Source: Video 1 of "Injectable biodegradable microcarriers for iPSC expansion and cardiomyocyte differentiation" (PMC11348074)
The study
The authors make porous, biodegradable PLGA polymer beads (TIPS microcarriers, sieved to under 250 µm diameter), coat them with vitronectin, and test them as a substrate for growing human induced pluripotent stem cells (iPSC) and iPSC-derived cardiomyocytes, and for delivering these cells by injection.

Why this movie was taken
It is part of the functional description of cardiomyocytes cultured on the microcarriers, here after 7 days in culture. The cells come from a human episomal iPSC line. The image is a single-panel, greyscale transmitted-light view with no fluorescent marker; the methods say brightfield was used for recording activity. The video list does not mention injection, but the main text cites this video for cells after injection through a needle, so whether this sample was injected is unsure. No electrical stimulation is mentioned for this video. The methods give 60 frames per second for 30 s for activity recordings, but this file has 75 frames, so its true frame interval is unknown. No clock or scale bar is shown.

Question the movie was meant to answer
Do the cells on the microcarriers show any spontaneous mechanical activity, and if so, where in the field and with what pattern over time?

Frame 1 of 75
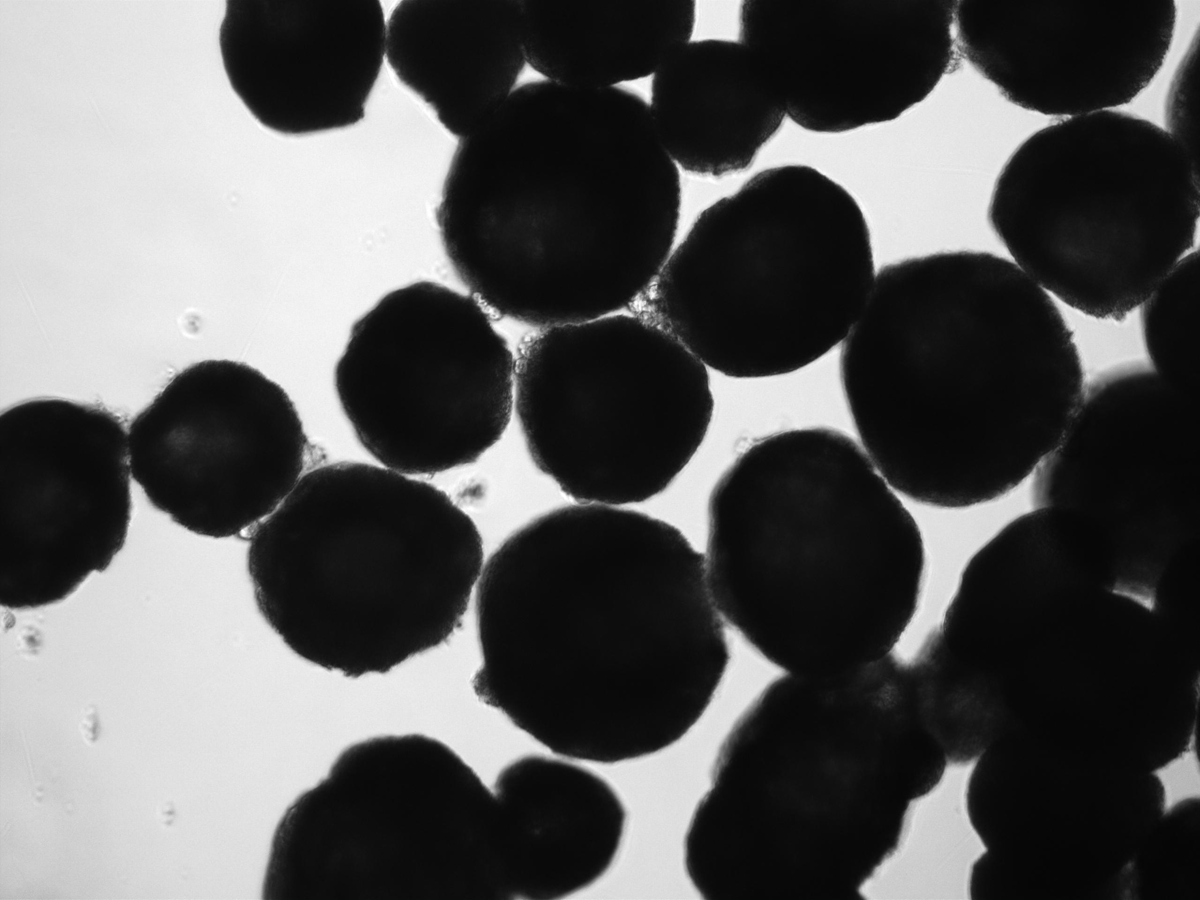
Human iPSC-derived cardiomyocytes are being asked whether, after a week on vitronectin-coated porous PLGA beads, they still beat on their own. In such immature cardiomyocytes, other work shows that spontaneous depolarisation, driven by pacemaker currents and calcium cycling, opens L-type calcium channels; calcium released from the sarcoplasmic reticulum then lets myosin pull on actin in the sarcomeres. Gap junctions can spread the excitation between touching cells, and integrins transmit the force to the coated polymer. A contraction should therefore tug on a bead or on the tissue joining two beads, and neighbours moving together would suggest electrical coupling, though a passive pull could look similar.

The polymer blocks transmitted light, so cells over the bead faces are hidden and only those at the rims and in the gaps can be seen. Thin, rough, translucent material fringes many beads, and granular, rounded clumps, probably cells with some debris, fill several contact points, including those around the small bead in the close-up and the junctions among the central beads. These clumps may bridge carriers into aggregates, but touching beads alone do not prove it. A few rounded bodies lie loose, perhaps detached or dead cells. One still frame cannot show whether the cells are contracted, relaxed or quiescent.

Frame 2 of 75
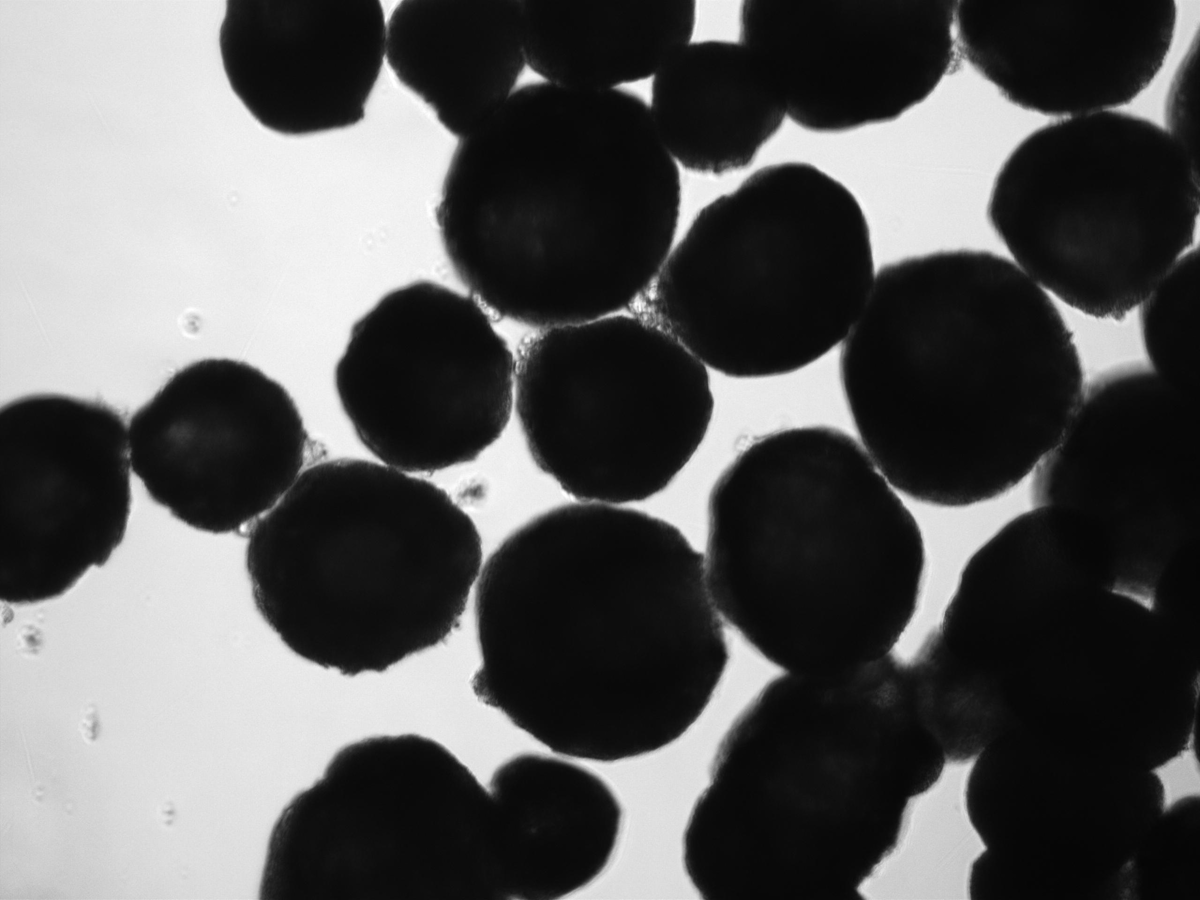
The bead aggregate has moved by a small amount, but it is not yet clear that cardiomyocytes are pulling on it. The three-bead chain at the open edge shifts together toward the upper part of the field, most at its outermost bead and less toward the central cluster, while the loose bodies in the open area hardly move. The stage therefore did not simply slide. The clumps at the chain's contacts travel with their beads, as does a rounded body under the outermost one, suggesting they are attached. This strengthens the idea that tissue joins these carriers, though touching beads can also push one another.

Sarcomere shortening in cells on the rims or in the junctions could swing the free end of the chain furthest. However, a separate pair of carriers at the lower edge, which does not touch the chain, shifts nearly as far, toward the open area. Movement of unconnected carriers in different directions fits a disturbance of the fluid, or settling, at least as well as a beat. A quick, repeated return would favour beating.

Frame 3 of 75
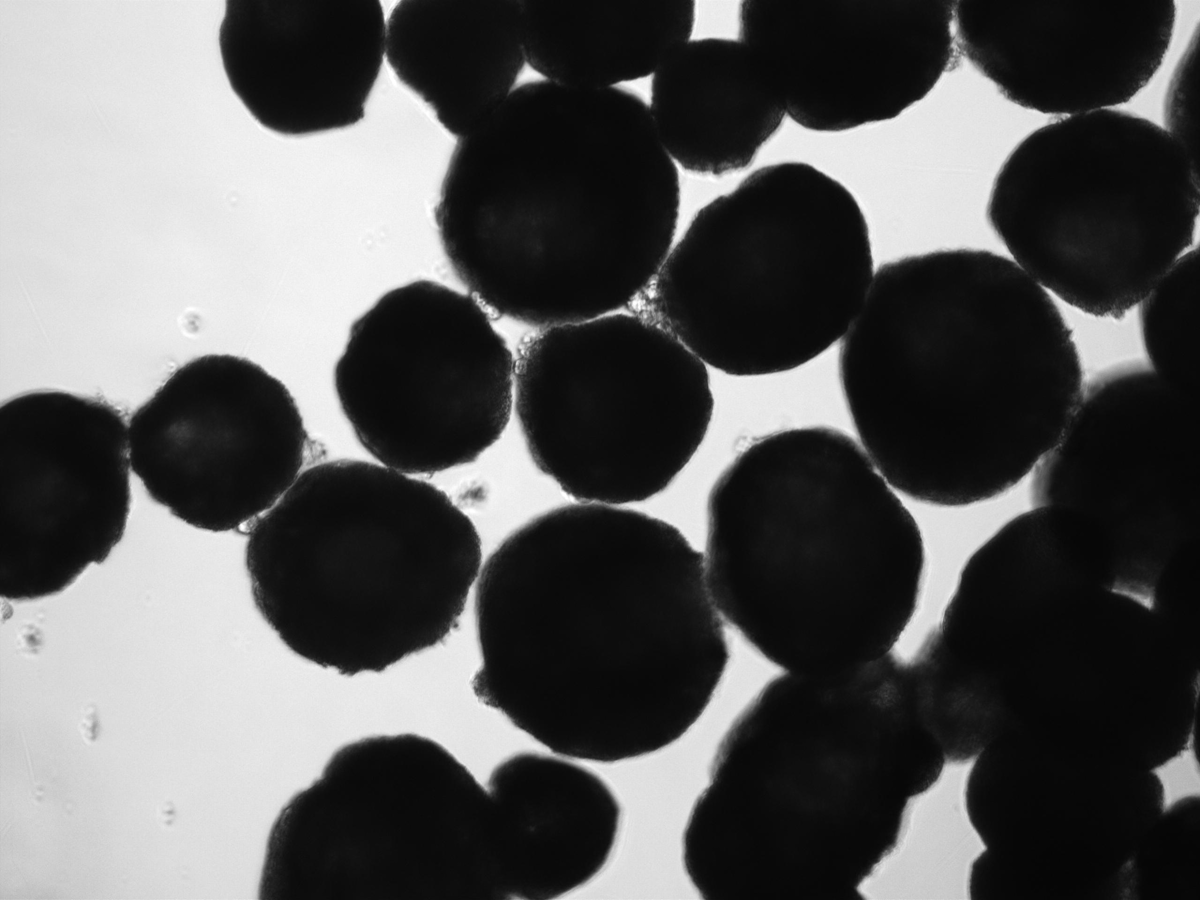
The chain's swing is already dying down: its two outer carriers still move the same way, but each step is clearly smaller than the one before. The innermost bead barely moves and the loose bodies in the open area stay nearly in place, so the chain bends at the junction between its middle and inner beads rather than shifting as a whole. Granular tissue occupies both sides of that junction, which may let the free arm hinge there. A shrinking step is what recoil or settling looks like, and it gives no support to a contraction that is still building up.

The large upper central bead, the egg-shaped one beside it and the large bead beyond all move slightly outward, away from the crowded side of the aggregate. They might be recoiling after a pull that came before the recording, or settling with the rest of the field. A loose body just below the small left-hand carrier moves away from it farther than any of these, so something local is also acting there. One-way movement cannot yet separate cell activity from flow.

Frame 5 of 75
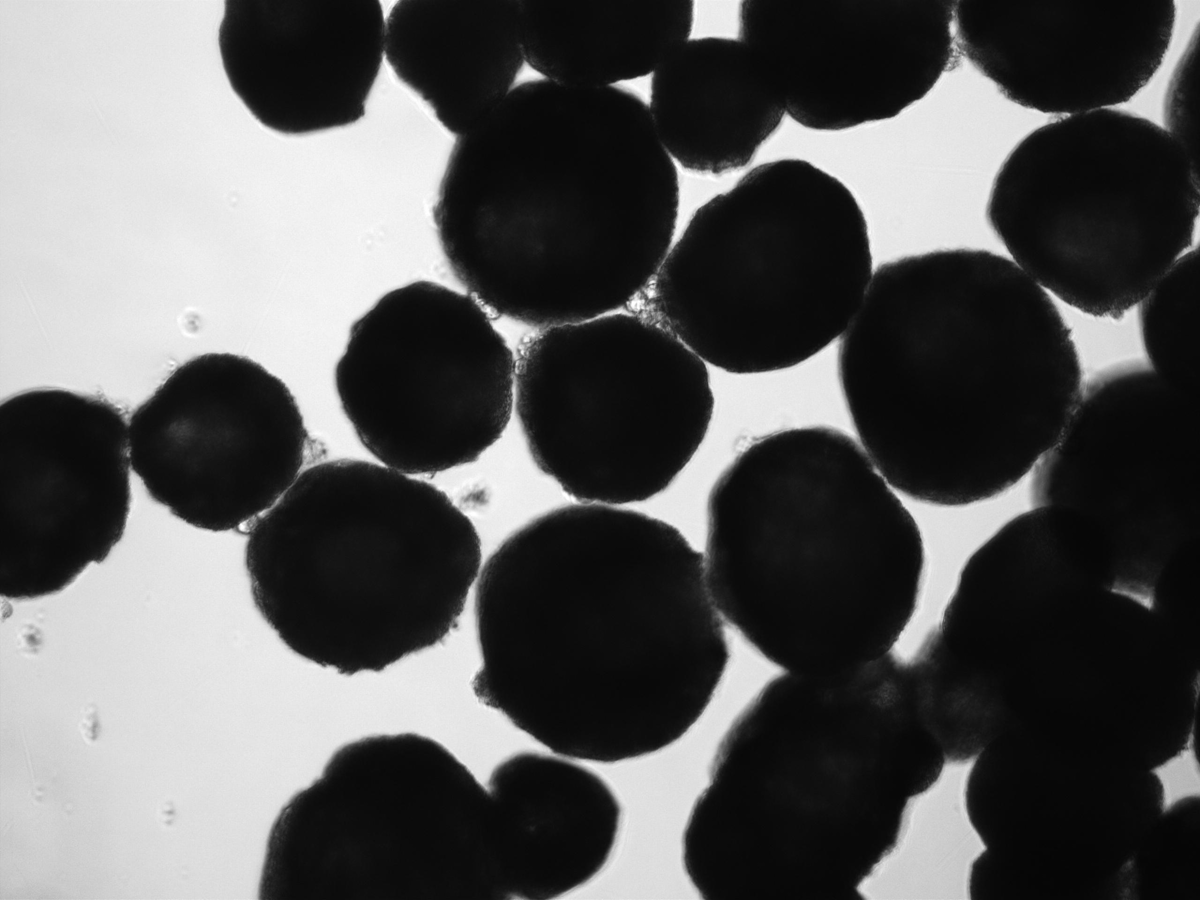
The carriers of the central cluster are probably recoiling as cardiomyocytes relax from a pull made before the recording began. The egg-shaped carrier beside the granular clump moves away from the lower central bead, the large upper bead and the large bead beyond shift slightly outward, and the clump goes with them. All of these steps shrink and the motion has nearly stopped by the end. In cardiomyocytes generally, relaxation slows in this way as calcium is cleared and stretched tissue gives back its tension, whereas a new contraction should start abruptly.

The outer arm of the chain also creeps to a near stop. Because carriers elsewhere in the field moved at first too, settling after a disturbance could still explain part of this. The loose body below the small left-hand carrier keeps moving away from it by more than any carrier moves, while that carrier only now starts to edge toward the lower central bead. Open-area loose bodies hardly move, so the dish is not sliding. Without an active stroke in view, beating is still not established.

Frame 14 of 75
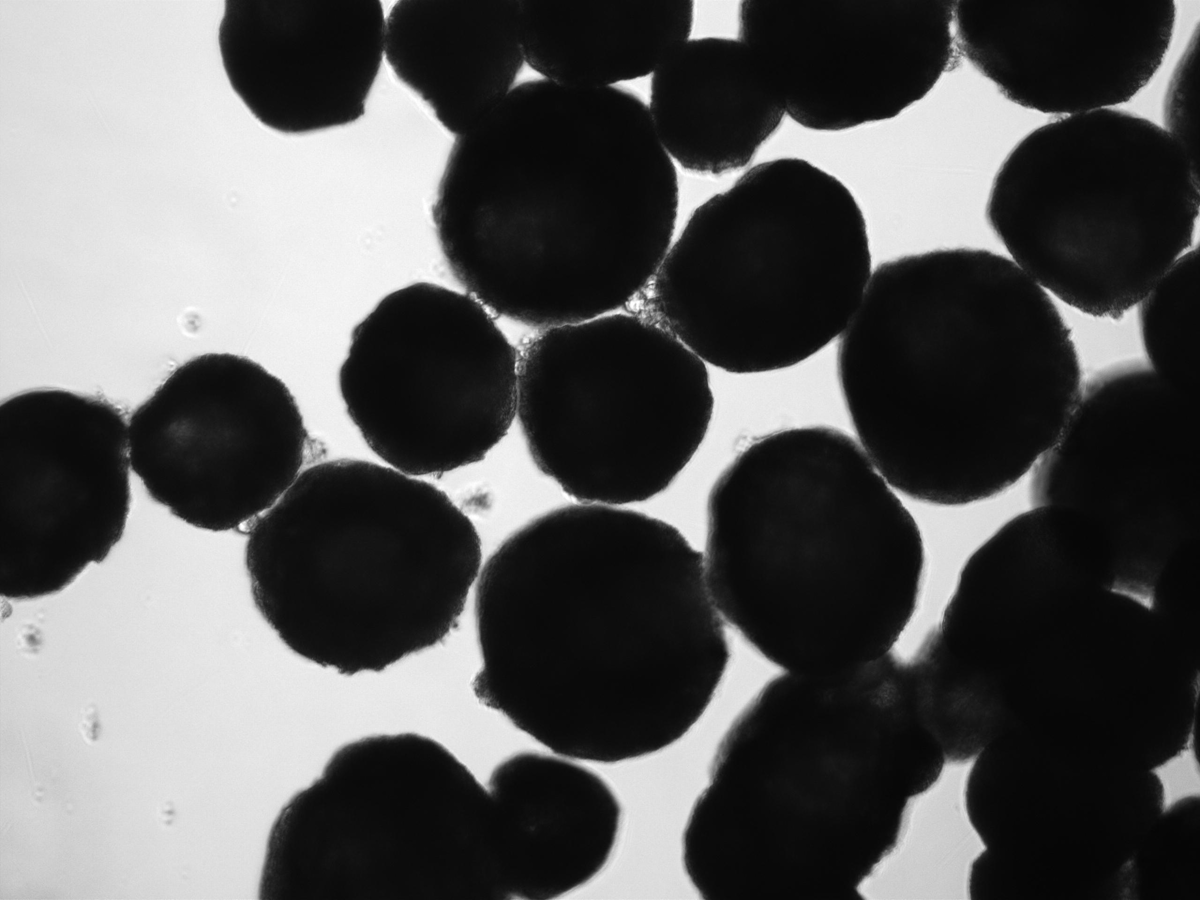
The small left-hand carrier of the central cluster drifts toward the lower central bead and narrows the gap between them, probably as cells or tissue elsewhere on it relax. It travels about 2% of its own diameter, fast at first and then ever more slowly, with no sudden start, while the lower central bead hardly moves. That smooth slowing is what elastic recoil looks like; granular cells sit at the upper end of this contact and could shorten to close it, but an active pull would be expected to begin abruptly. A loose body just below moves with the carrier and about as far, so it is probably tethered to it or carried by displaced fluid; those in the open area stay put.

The egg-shaped carrier and the large upper one only finish their outward drift, also slowing, and the chain keeps nearly all of its earlier displacement. The field as a whole is quieting down, as between beats or after a disturbance. Without an active stroke, passive settling remains possible and rhythmic beating is still unproven.

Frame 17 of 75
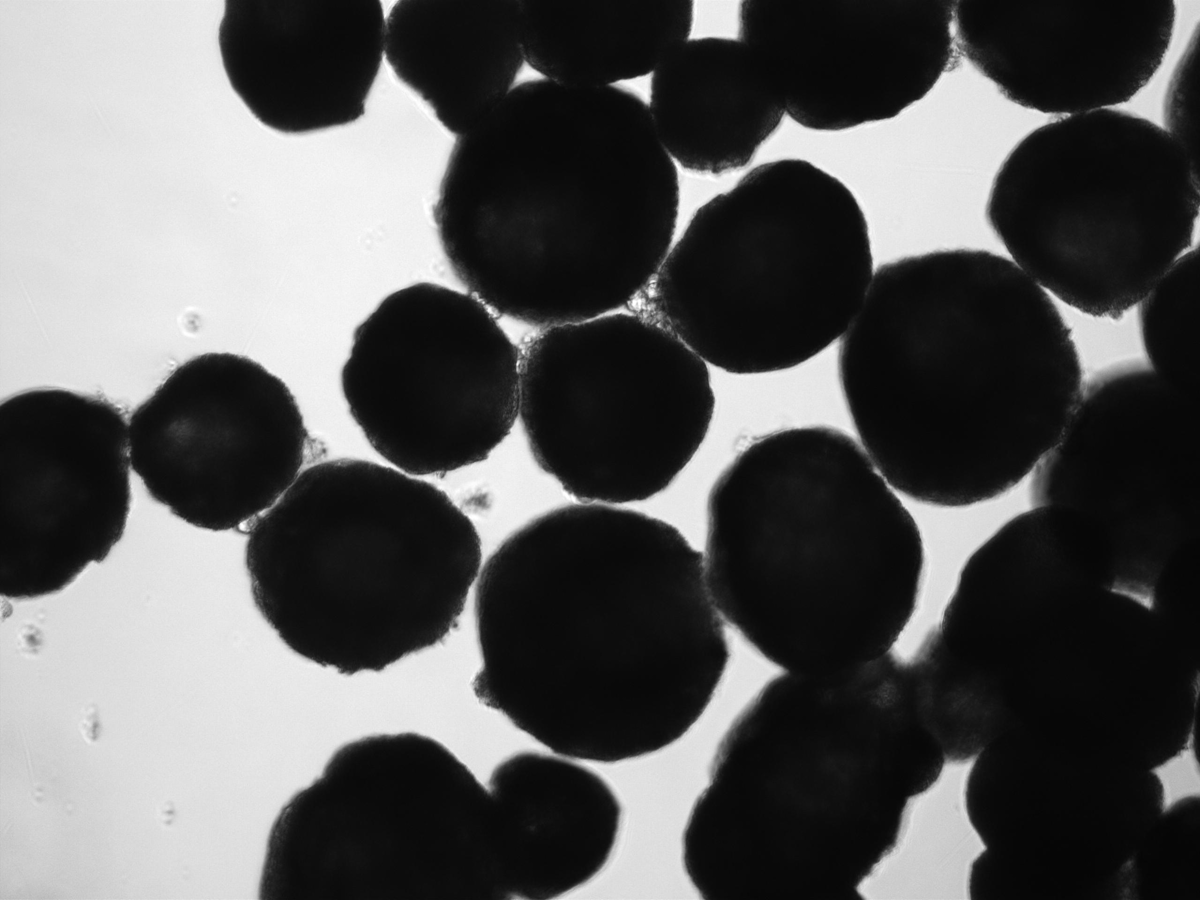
Cardiomyocytes in or beside the central cluster probably start a new pull here. The cluster holds almost still for two frames, then several carriers step together in the last one: the small left-hand bead, the lower central bead, the egg-shaped bead and the large bead beyond it all shift slightly toward the crowded side of the aggregate, while the large upper bead moves less. The chain, the carriers below the cluster and the loose bodies stay put, so neither the dish nor the surrounding fluid appears to carry everything along.

A pause followed by an abrupt, shared step fits a contraction better than slow settling. Because the left-hand contact keeps its narrow gap, the force probably comes from farther into the aggregate, passing through attached tissue; electrically coupled cells contracting at several contacts could look the same. The egg-shaped bead also reverses its earlier drift, so part of this could instead be recoil as another site relaxes. The step is small, and only its repetition would establish rhythmic beating.

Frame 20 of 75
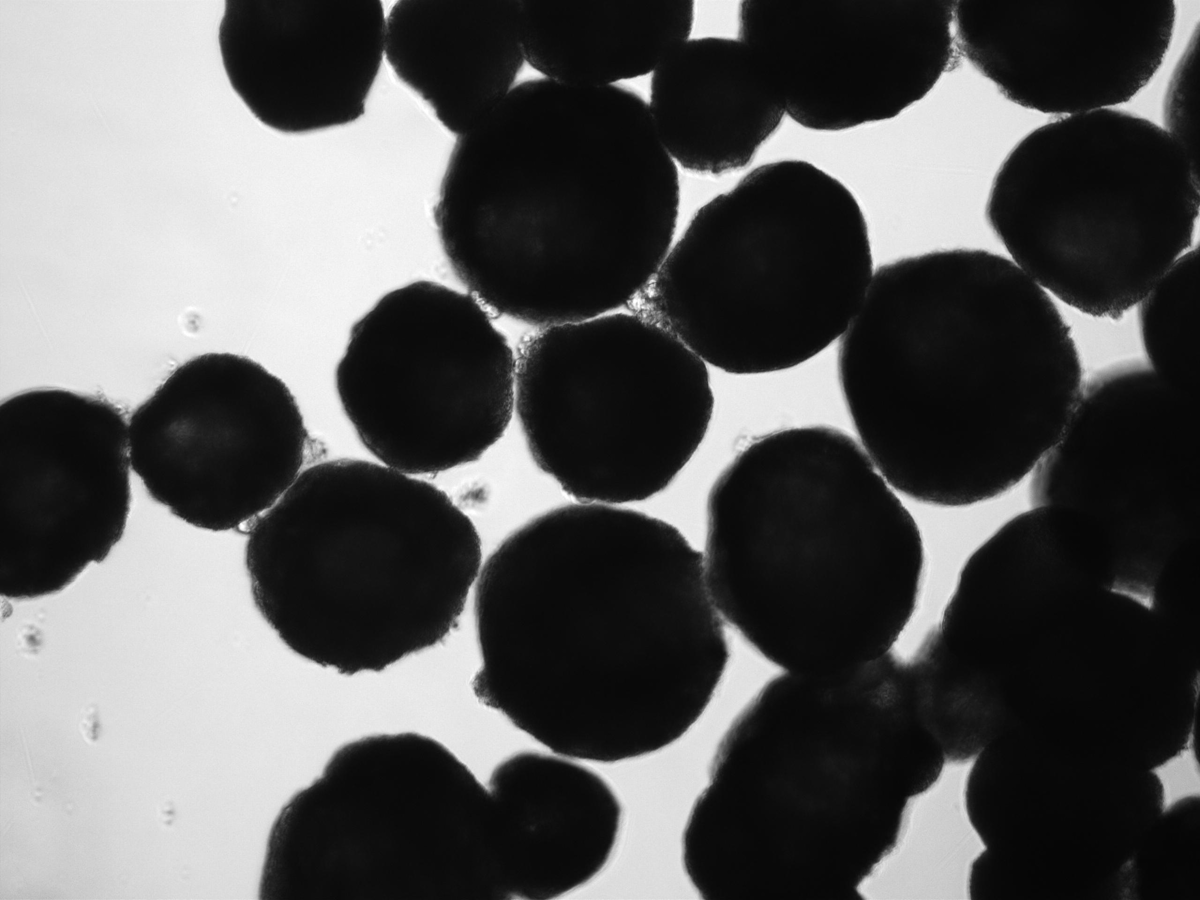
The cardiomyocytes driving the shared pull finish contracting and then relax, giving the first complete contraction and return so far. The egg-shaped carrier, the large upper one, the clump between them and the large bead beyond step farther toward the crowded side in the first frame, then swing most of the way back in the next two. A rapid rise and a prompt return of the same attached carriers, with the chain and the open-area loose bodies at rest, makes settling or flow unlikely. In cardiomyocytes generally, the sarcoplasmic reticulum takes calcium back up, myosin lets go of actin, and stretched tissue recoils.

The small left-hand carrier is carried inward with the others for one frame, then moves outward faster than any of them, and already lies beyond where it rested before the pull. Recoil alone should not easily overshoot, so other cardiomyocytes may be pulling it outward. The loose body just below turns outward a frame before the carrier does, so it is not merely dragged by this carrier and may mark where that second pull begins. One cycle does not show rhythm.

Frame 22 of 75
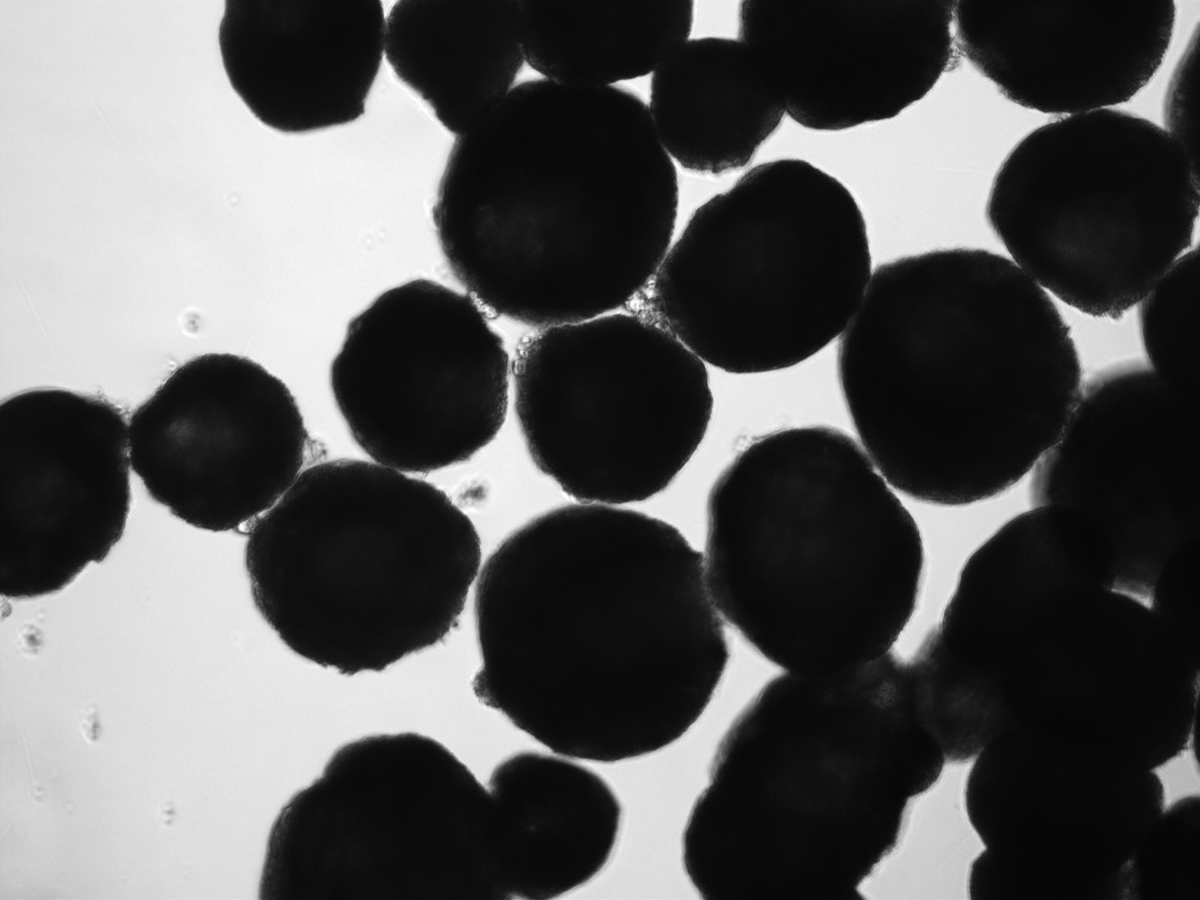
The small left-hand carrier is still travelling outward, now slightly upward along the aggregate as well, probably under an active pull by cardiomyocytes elsewhere on it. Its two steps are about equal, with no slowing, and they carry it well past the place where it rested before the shared pull. The lower central carrier moves little, so a clear gap has opened between them. Passive recoil would slow as tension fades and stop near the resting place, so a second contracting site fits better, perhaps on the hidden bead faces or at the carrier's other contacts.

The granular cells beside the gap stay with the lower central carrier as it opens. They are therefore probably not pulling the small carrier outward.

The large upper carrier, the egg-shaped one and the clump between them also shift slightly outward, which completes the relaxation of the shared pull. Two sites thus act in succession here, the second starting about as the first lets go. The middle carrier of the chain barely begins to move in the last frame; whether any of this repeats is not yet known.

